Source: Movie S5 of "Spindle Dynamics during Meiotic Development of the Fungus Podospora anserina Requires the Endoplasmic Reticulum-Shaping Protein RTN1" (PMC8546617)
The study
The authors tag and delete the reticulon RTN1 and the related proteins YOP1 and YOP2, and examine the ER, hyphal growth and sexual development.

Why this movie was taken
RTN1 had been imaged with GFP on its C terminus; here GFP is on the N terminus (GFP-RTN1), to check that the tag position does not dictate where the protein is seen. GFP::RTN1 is an ectopic transgene driven by the Neurospora crassa ccg-1 promoter. Live confocal imaging of growing leading hyphae from young colonies. Two segments: first, cells lacking the native RTN1 gene (Δrtn1, opening title card), bar 2 µm; second, cells with native RTN1 (RTN1+), bar 5 µm. Three stacked panels: top, GFP-RTN1 (green; the caption writes RTN1-GFP); middle, bright field; bottom, merge. Clock in minutes:seconds. Imaging settings differ between segments, so brightness cannot be compared.

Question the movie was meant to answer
Where is GFP-RTN1 in growing hyphae of each background, and does its distribution change over time or with growth?

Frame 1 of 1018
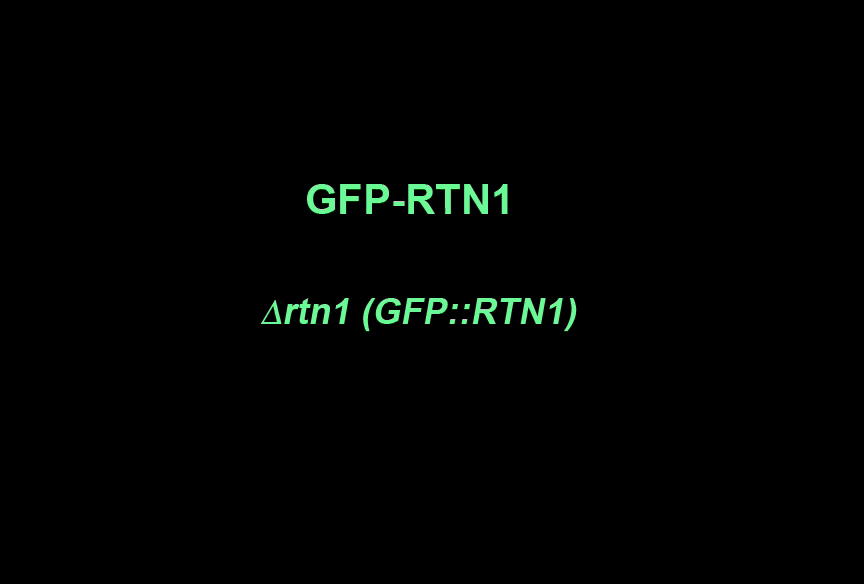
The system is the leading hypha of *Podospora anserina*, a tubular cell that grows only at its apex. Turgor pushes against the wall while secretory vesicles, which in filamentous fungi typically gather in a Spitzenkörper just behind the tip, deliver new membrane and wall-building enzymes. The ER supplies much of that cargo and has to extend forward with the tip. Reticulons such as RTN1 help shape it: in other organisms, their hydrophobic hairpins wedge into the cytosolic leaflet and curve the membrane, stabilizing tubules and sheet edges, a job shared with YOP1-type proteins.

The experiment asks where RTN1 resides along a growing hypha and whether that pattern holds as the tip advances. Moving GFP to the N terminus tests whether the tag's position dictates location. In the Δrtn1 cells announced here, GFP-RTN1 is the only RTN1 present, so it does not compete with native protein for membrane sites or partners. The ccg-1 promoter, however, may set an unnatural dose, and excess reticulon can itself remodel ER.

No hypha is visible yet; the title card establishes only the genotype. The state of the ER, GFP-RTN1's location and whether the tip is growing all remain unknown.

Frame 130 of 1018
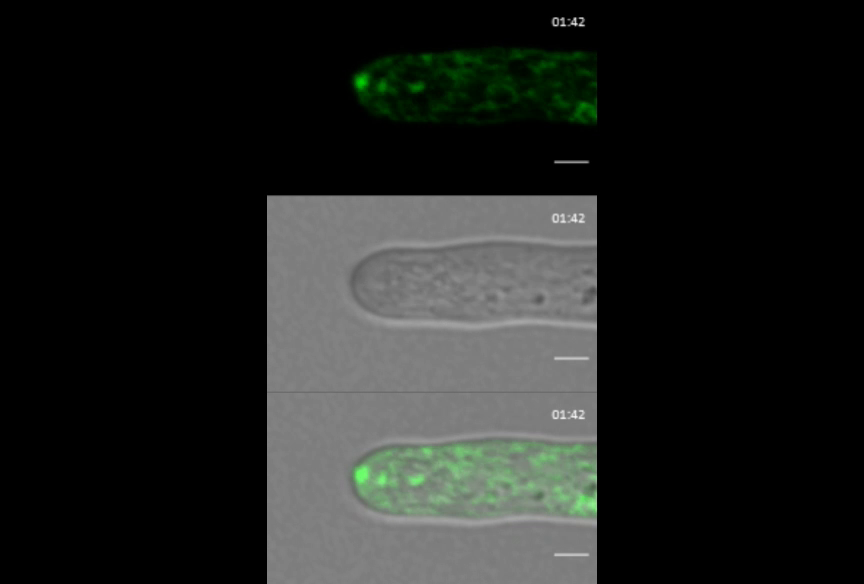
The Δrtn1 hypha is growing at its apex while keeping GFP-RTN1 in two pools: an ER-like meshwork through the cytoplasm and a compact focus just inside the tip. Between 0:11 and 1:42 the tip advances about 3.5 µm relative to the surrounding medium and the focus travels with it, so the cell must continually rebuild or carry this domain forward. Its position matches that expected for a Spitzenkörper, but without a vesicle marker it could equally be a knot of curved ER tubules close by.

Just behind the apex, GFP-RTN1 also gathers in transient bodies: an elongated one at 0:42, an irregular cluster at 1:13 and smaller spots by 1:42. These are probably remodelling ER, though membrane passing through the focal plane or excess reticulon could contribute.

The apex becomes blunter, yet after the first half minute growth holds near 2.2 µm/min, so the rounder dome does not reflect a steady loss of growth. It may mean that wall delivery is less tightly focused. The overall dimming is probably photobleaching, so it cannot be read as RTN1 loss.

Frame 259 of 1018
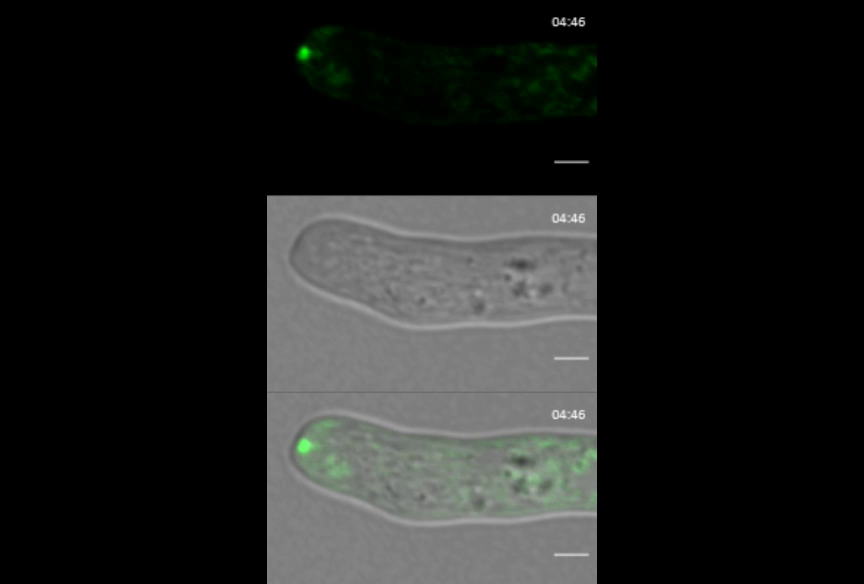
The hypha turns while it keeps growing, and its GFP-RTN1 focus moves to the new apex. The focus drifts off-axis from about 1:42. Between about 1:59 and 2:05 it dims and spreads while an irregular GFP-RTN1 body just behind it is bright, then by 2:07 it is tight and bright again on the side toward which the tip then extends. The ER domain may therefore loosen and regather during the turn, although bright-field contrast changes at 2:07, so a focal shift probably contributes. In other fungi, Spitzenkörper position correlates with growth direction (PMC6613077). The GFP-RTN1 focus behaves as expected for something associated with that centre, though this does not show that RTN1 steers.

Relative to the medium the tip gains about 5.5 µm, slowing from roughly 2.2 to just over 1 µm/min without stopping, so the earlier blunting was not a lasting loss of polarity. Dark organelles stay roughly the same distance behind it, so cytoplasm migrates forward with growth.

The subapical meshwork fades much more than the focus. Bleaching probably contributes, but the persistent focus suggests retention or resupply of GFP-RTN1 there. Diffuse patches return behind it by 4:15–4:46, possibly ER regathering as growth slows; light stress could explain the slowing.

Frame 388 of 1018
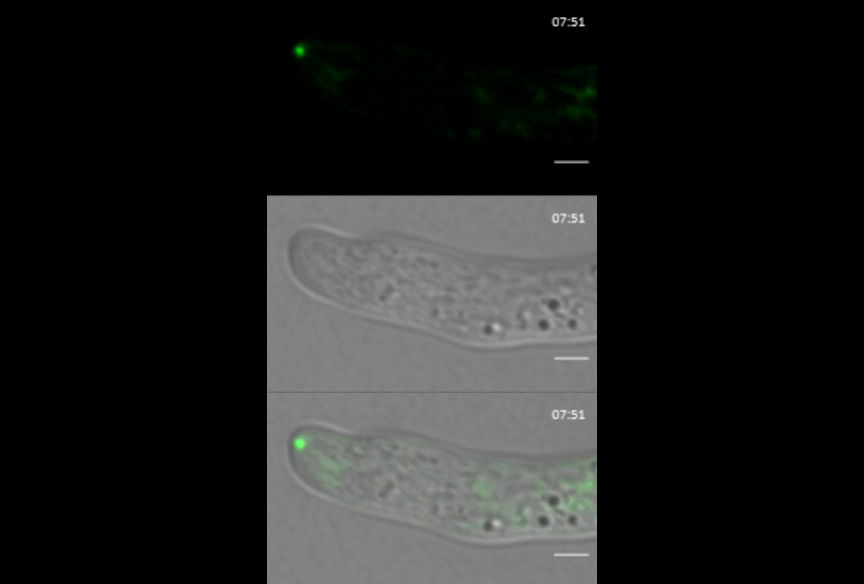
The hypha keeps elongating, and the GFP-RTN1 focus stays just inside the apex, on the side where the dome extends. The apex holds its place in view, but the medium and the bend in the older wall both slip about 4 µm further behind it. The whole field is therefore drifting backward, and the gap is new tip growth at roughly 1.3 µm/min.

From about 6:14 the tip tapers toward the focus and a dent appears in its flank, and by 7:51 a narrower, rounded dome extends beyond that dent, consistent with redirected wall delivery. Dark organelles move forward relative to the wall bend but lag the tip by about 2 µm, so their transport no longer fully matches growth.

The focus is persistent but not constant. As the dome narrows it becomes irregular and loses about half its signal between 6:14 and 6:37, then recovers most of it by 7:37. Bleaching cannot recover, so GFP-RTN1 is probably dispersing and regathering at the apex, although a small focal shift cannot be excluded. Elongation continues through the dip. Behind the focus, weak GFP-RTN1 patches change shape, broadening at 7:19 and becoming streaky at 7:51, which probably reflects mobile subapical ER.

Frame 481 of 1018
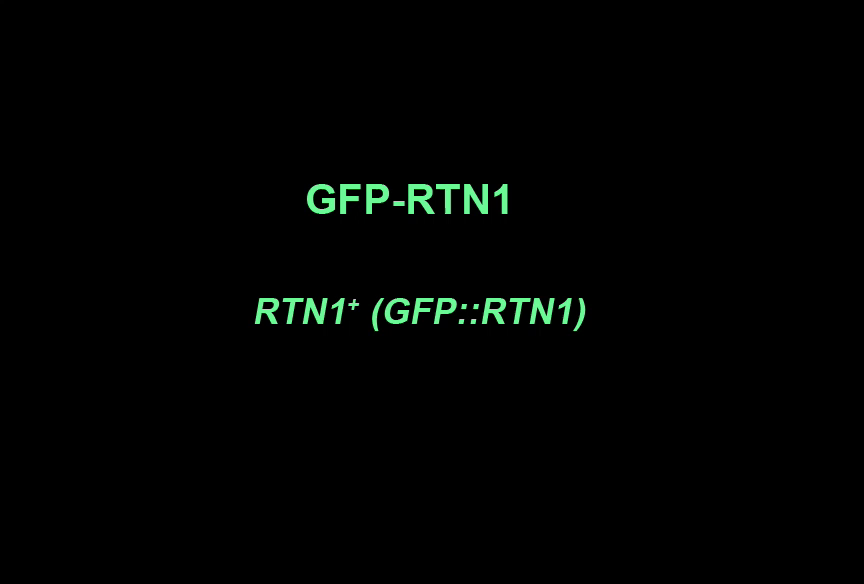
The Δrtn1 hypha continues to extend, slightly more slowly, and keeps its GFP-RTN1 focus at the apex to the end of its sequence at 9:58. The dent in its flank deepens and falls about 1.5–2 µm further behind the tip between 7:51 and 9:38, so growth is roughly 1 µm/min. The dent probably marks where the cell redirected wall delivery, now left behind as the narrower new dome extends. Dark organelles also fall about 2 µm further behind the tip, so the cytoplasm still lags apical growth.

The focus looks fainter and spread out from about 9:31 to 9:50, but the wall outline changes contrast over exactly those seconds, and when the wall regains its sharp outline at 9:55 the focus is compact again. That loss was therefore a focal shift rather than dispersal of the ER domain; the remaining dimming is probably bleaching. Weaker GFP-RTN1 persists as diffuse patches behind the apex and a net-like pool among the older organelles. Apical accumulation therefore does not require native RTN1.

The experiment now turns to RTN1+ cells, where untagged RTN1 could compete for the same membrane sites; no hypha of this background is visible yet.

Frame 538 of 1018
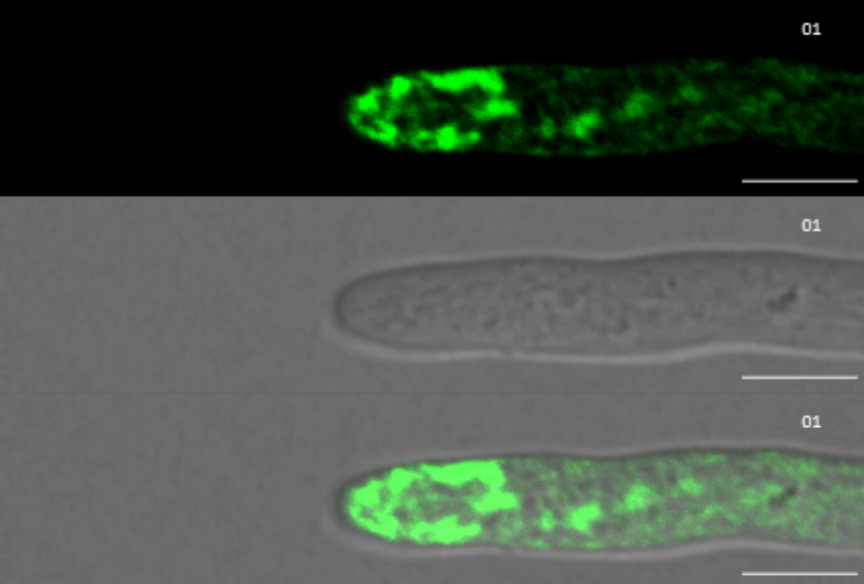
The RTN1+ hypha concentrates GFP-RTN1 in its first 7–8 µm, but as a cluster of thick ER-like patches rather than the single apical focus of the Δrtn1 cell. The patches line the cortex from the apex back and surround a dimmer core, so the ER here is probably regional, with reticulon-rich, highly curved membrane packed around cytoplasm holding other cargo. Bright field shows no large vacuole that would explain the core.

Behind a rather abrupt boundary, the cell keeps a weaker meshwork plus a few bodies about 10–15 µm from the tip, resembling the transient subapical bodies of the first cell. Apical enrichment therefore occurs with native RTN1 present too. The broader pattern could reflect competition for sites, extra total reticulon reshaping ER, or simply this hypha's growth state; one cell cannot separate these. The tapered apex suits a polarized tip, but a single time point cannot show growth.

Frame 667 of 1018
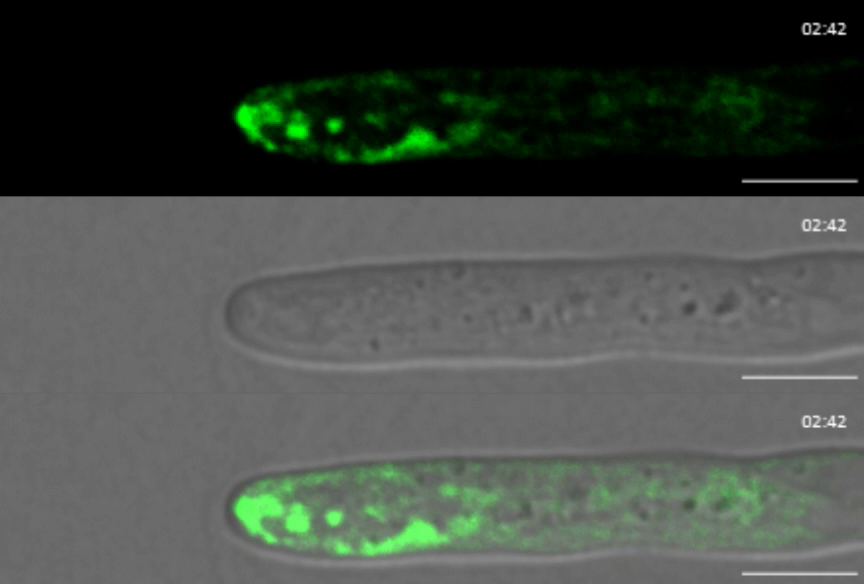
The RTN1+ hypha is growing fast and gathers much of its GFP-RTN1 into an apical focus. Relative to the older wall and the medium, which slip backward in view, its tip advances about 9–10 µm in 2:41, nearly 4 µm/min. Dark organelles move past a wall bend and lose only about 2 µm on the tip, so most of the cytoplasm migrates forward with growth.

The reticulon-rich ER splits into an apical pool that travels and bodies that do not keep up. Its patches break up and rearrange over the first minute, a compact focus forms by about 1:15, and an apical bright pool persists through 2:42, often with arms along the flanks. Behind it, loops and bodies come and go. A thick cortical band forms just behind the apex by 1:57, is prominent at 2:14, then thins while falling steadily further behind the tip. It therefore advances more slowly than the apex, as expected if ER made or gathered near the tip is partly left along the cortex, though membrane crossing the focal plane could contribute.

This weakens my earlier contrast with the Δrtn1 cell, since the missing focus was a passing state. General dimming may be bleaching.

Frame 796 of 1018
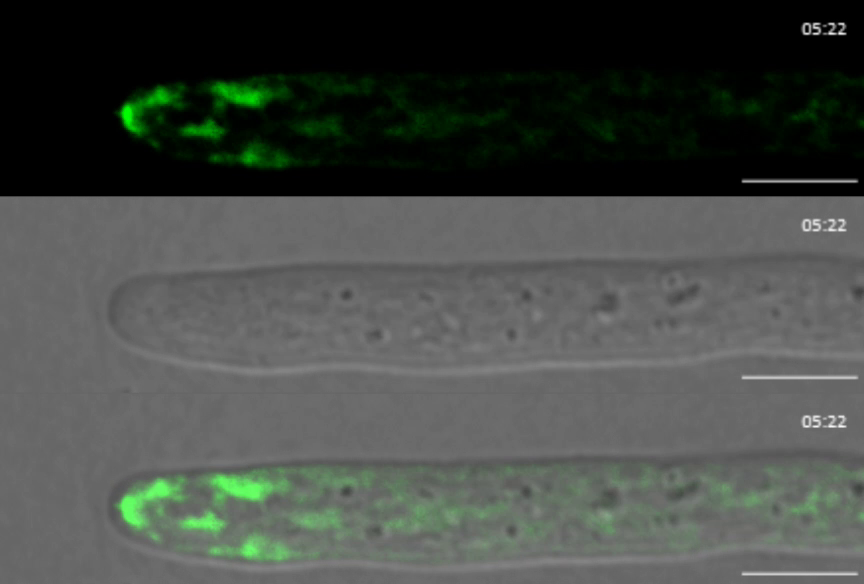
The RTN1+ hypha sustains fast polarized growth and keeps GFP-RTN1 at its apex while reticulon-rich ER bodies are left behind. The wall bend falls roughly another 10 µm behind the tip, again near 4 µm/min, and the tip keeps an even pace, so imaging has not visibly slowed it.

The apical pool persists but changes form: it becomes a forked cap by 3:34, a small focus with a thin cortical lining by 4:28 and a pointed focus with an arc along one flank by 5:22. Further back, a hooked, bar-like body is bright at 3:14, fades by 3:46, and weaker GFP-RTN1 remains near that stretch of cortex, brightening again around 4:38. It lies about 7 µm behind the tip at first and 11 µm or more by 5:00. A new cortical band forms close behind the apex at about 4:16 and likewise falls behind, from about 3 to 6 µm. These bodies advance much more slowly than the tip, so the cell probably retains or resupplies reticulon-rich membrane at the apex while shedding some into nearly stationary cortical ER. Focal-plane crossings could mimic some of the fading.

Dark organelles still advance past the wall bend, but lose about 3–5 µm on the tip, so forward transport matches growth less closely than before.

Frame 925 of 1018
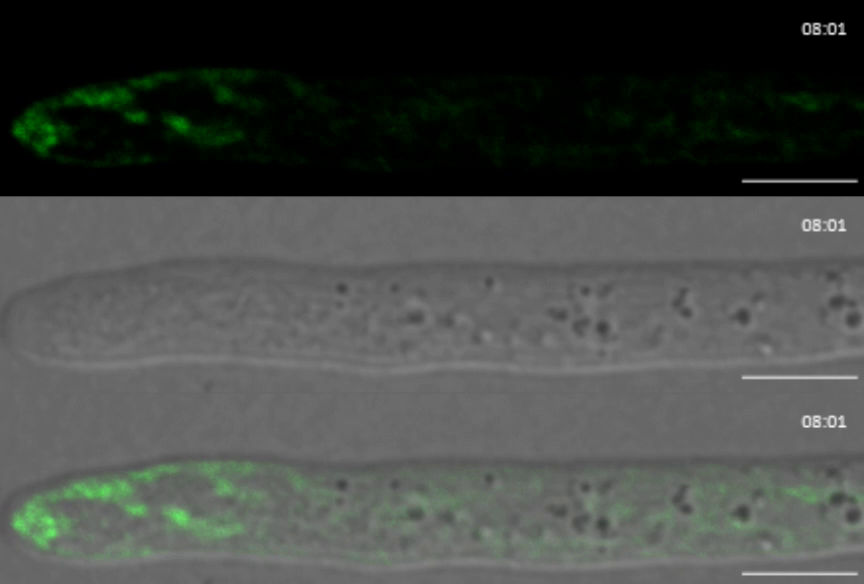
The RTN1+ hypha keeps growing quickly, and its GFP-RTN1 stays enriched at the apex while switching between a tight focus and a more open cluster. Older wall contours and a particle outside the cell both put growth at about 9–10 µm in 2:39, roughly 3.5 µm/min, close to the earlier pace. The focus is tight through about 6:34, opens into a ring-like cluster with trailing loops at 6:42, tightens to a spot by 7:06, then forms a gapped, net-like cluster at 8:01. The tip domain is therefore probably dynamic ER that loosens and regathers, although a small focal shift could also reveal its gaps.

A cortical band gathers on one flank by 6:14–6:24, is long and bright at 6:42, and thins by 7:34. A rounded body beside it lasts from about 6:44 to 7:14 while slipping back from the tip. As before, such bodies appear a few micrometres behind the apex, fall behind as it advances and fade, so they are short-lived compared with the apical pool.

The dome narrows asymmetrically and the focus shifts slightly toward one flank, consistent with a mild turn. The organelle-poor apical zone lengthens by about 4 µm, so bulk cytoplasm continues to lag growth.

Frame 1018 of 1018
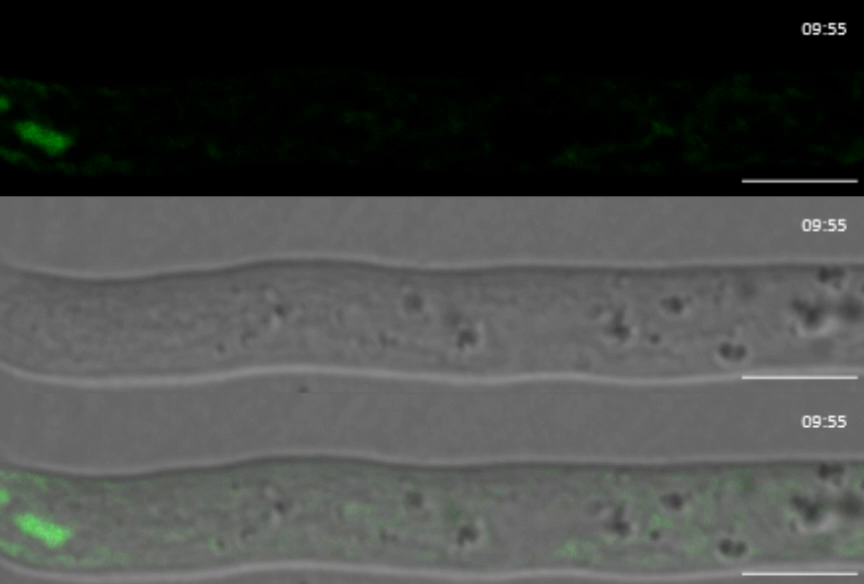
The RTN1+ hypha grows out of view, so the fate of its apical GFP-RTN1 pool cannot be followed to the end. Through 8:21 the pool is a bright apical spot with trailing arms, and the tip gains about 1.3 µm in 20 s, near its earlier 4 µm/min. By 9:55 the visible shaft bends away from its previous course, consistent with continued growth and a turn.

Subapical ER keeps reorganizing. Flank patches fade after 8:01, though focus also shifts at 8:13. After the tip has gone, a bright GFP-RTN1 body enters view from the tip side at about 9:20–9:25, is branched at 9:45 and is elongated, about 2.5 µm long, by 9:55. It comes into view at about the rate at which the older wall slips back, so it is probably another subapical body left nearly in place along the shaft, and is not the apical focus. A dark organelle cluster advances roughly 4 µm along the wall from 8:21, so cytoplasm still migrates forward.

Across both backgrounds, N-terminally tagged RTN1 concentrates near growing tips in a changing ER-like pattern, with or without native RTN1. A C-terminal tag is therefore not required for that location, although ccg-1-driven dosage may influence its form.

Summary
A hypha grows by delivering new membrane and wall to its apex while its cytoplasm, including the ER, moves forward behind it. In the Δrtn1 hypha (0:02–9:58), GFP-RTN1 forms a compact focus just inside the tip and a weaker ER-like meshwork further back. The focus shifts off-axis as the hypha turns (1:42–2:13), loses about half its signal as the dome narrows near 6:37, recovers by 7:37, and is still compact at 9:58; its fading at 9:31–9:50 is a focal shift. Growth slows from over 2 to about 1 µm/min without stalling.

The RTN1+ hypha (0:01–9:55) grows at 3.5–4 µm/min. GFP-RTN1 first fills the leading 7–8 µm as thick patches, forms an apical focus by about 1:15, then alternates between caps, spots and ring-like clusters through 8:21. Cortical bands and bodies appear a few micrometres behind the apex, advance much more slowly than it does, and fade as it leaves them behind. The tip leaves view at about 8:20. Bleaching and focal shifts limit what dimming and disappearance can tell us.

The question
The movie answers this partly. In both backgrounds GFP-RTN1 is enriched at the growing apex, with a weaker ER-like pool behind (frame 259, Δrtn1; frames 538 and 796, RTN1+). Enrichment travels with the tip, while its form changes, especially in RTN1+. A C-terminal tag or native RTN1 is therefore not required for it. The study's companion movie of C-terminal RTN1-GFP (Movie S3) likewise shows an apical focus and subapical bodies that trail behind the tip, so the two tags agree qualitatively.

The movie cannot say whether native RTN1 alters the pattern: there is one hypha per background, growth rates differ and brightness is not comparable. With no non-growing control, it cannot show that growth causes the changes. It lacks ER and Spitzenkörper markers, and ccg-1-driven dosage may affect form. Frame 1018 excludes the tip.

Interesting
1. The Δrtn1 focus shifts toward the side where the tip then extends. RTN1-rich membrane may associate with the Spitzenkörper or simply follow polarity. In companion Movie S4 the C-terminal RTN1-GFP focus sits about 0.3 µm behind the FM4-64 peak, dims with it and reappears with it off-axis, which supports association. By contrast, Sec63-marked ER strands in Aspergillus stay out of the tip dome (PMC3691152), so the RTN1 pool may be a specialized ER domain. Confidence is moderate for the association, low for any steering role. Co-image GFP-RTN1 with FM4-64 and a luminal ER marker, and compare steering in Δrtn1 without the transgene.

2. The RTN1+ apical pool travels with the tip while bodies behind it are left along the shaft. Tip ER may be retained there and shed into nearly stationary cortical ER, or focal-plane crossings may mimic some turnover. Confidence is moderate that bodies lag the tip, low on mechanism. Use fast volumetric imaging, FRAP, and native-promoter expression to exclude overdose.

3. In both cells, dark organelles advance but sometimes lag the tip; in RTN1+ the organelle-poor apical zone lengthens by about 4 µm between 5:22 and 8:01. Organelle transport may be partly uncoupled from extension. Confidence is moderate, given focus changes. Track labelled organelles in many hyphae, with and without microtubule or actin inhibitors.

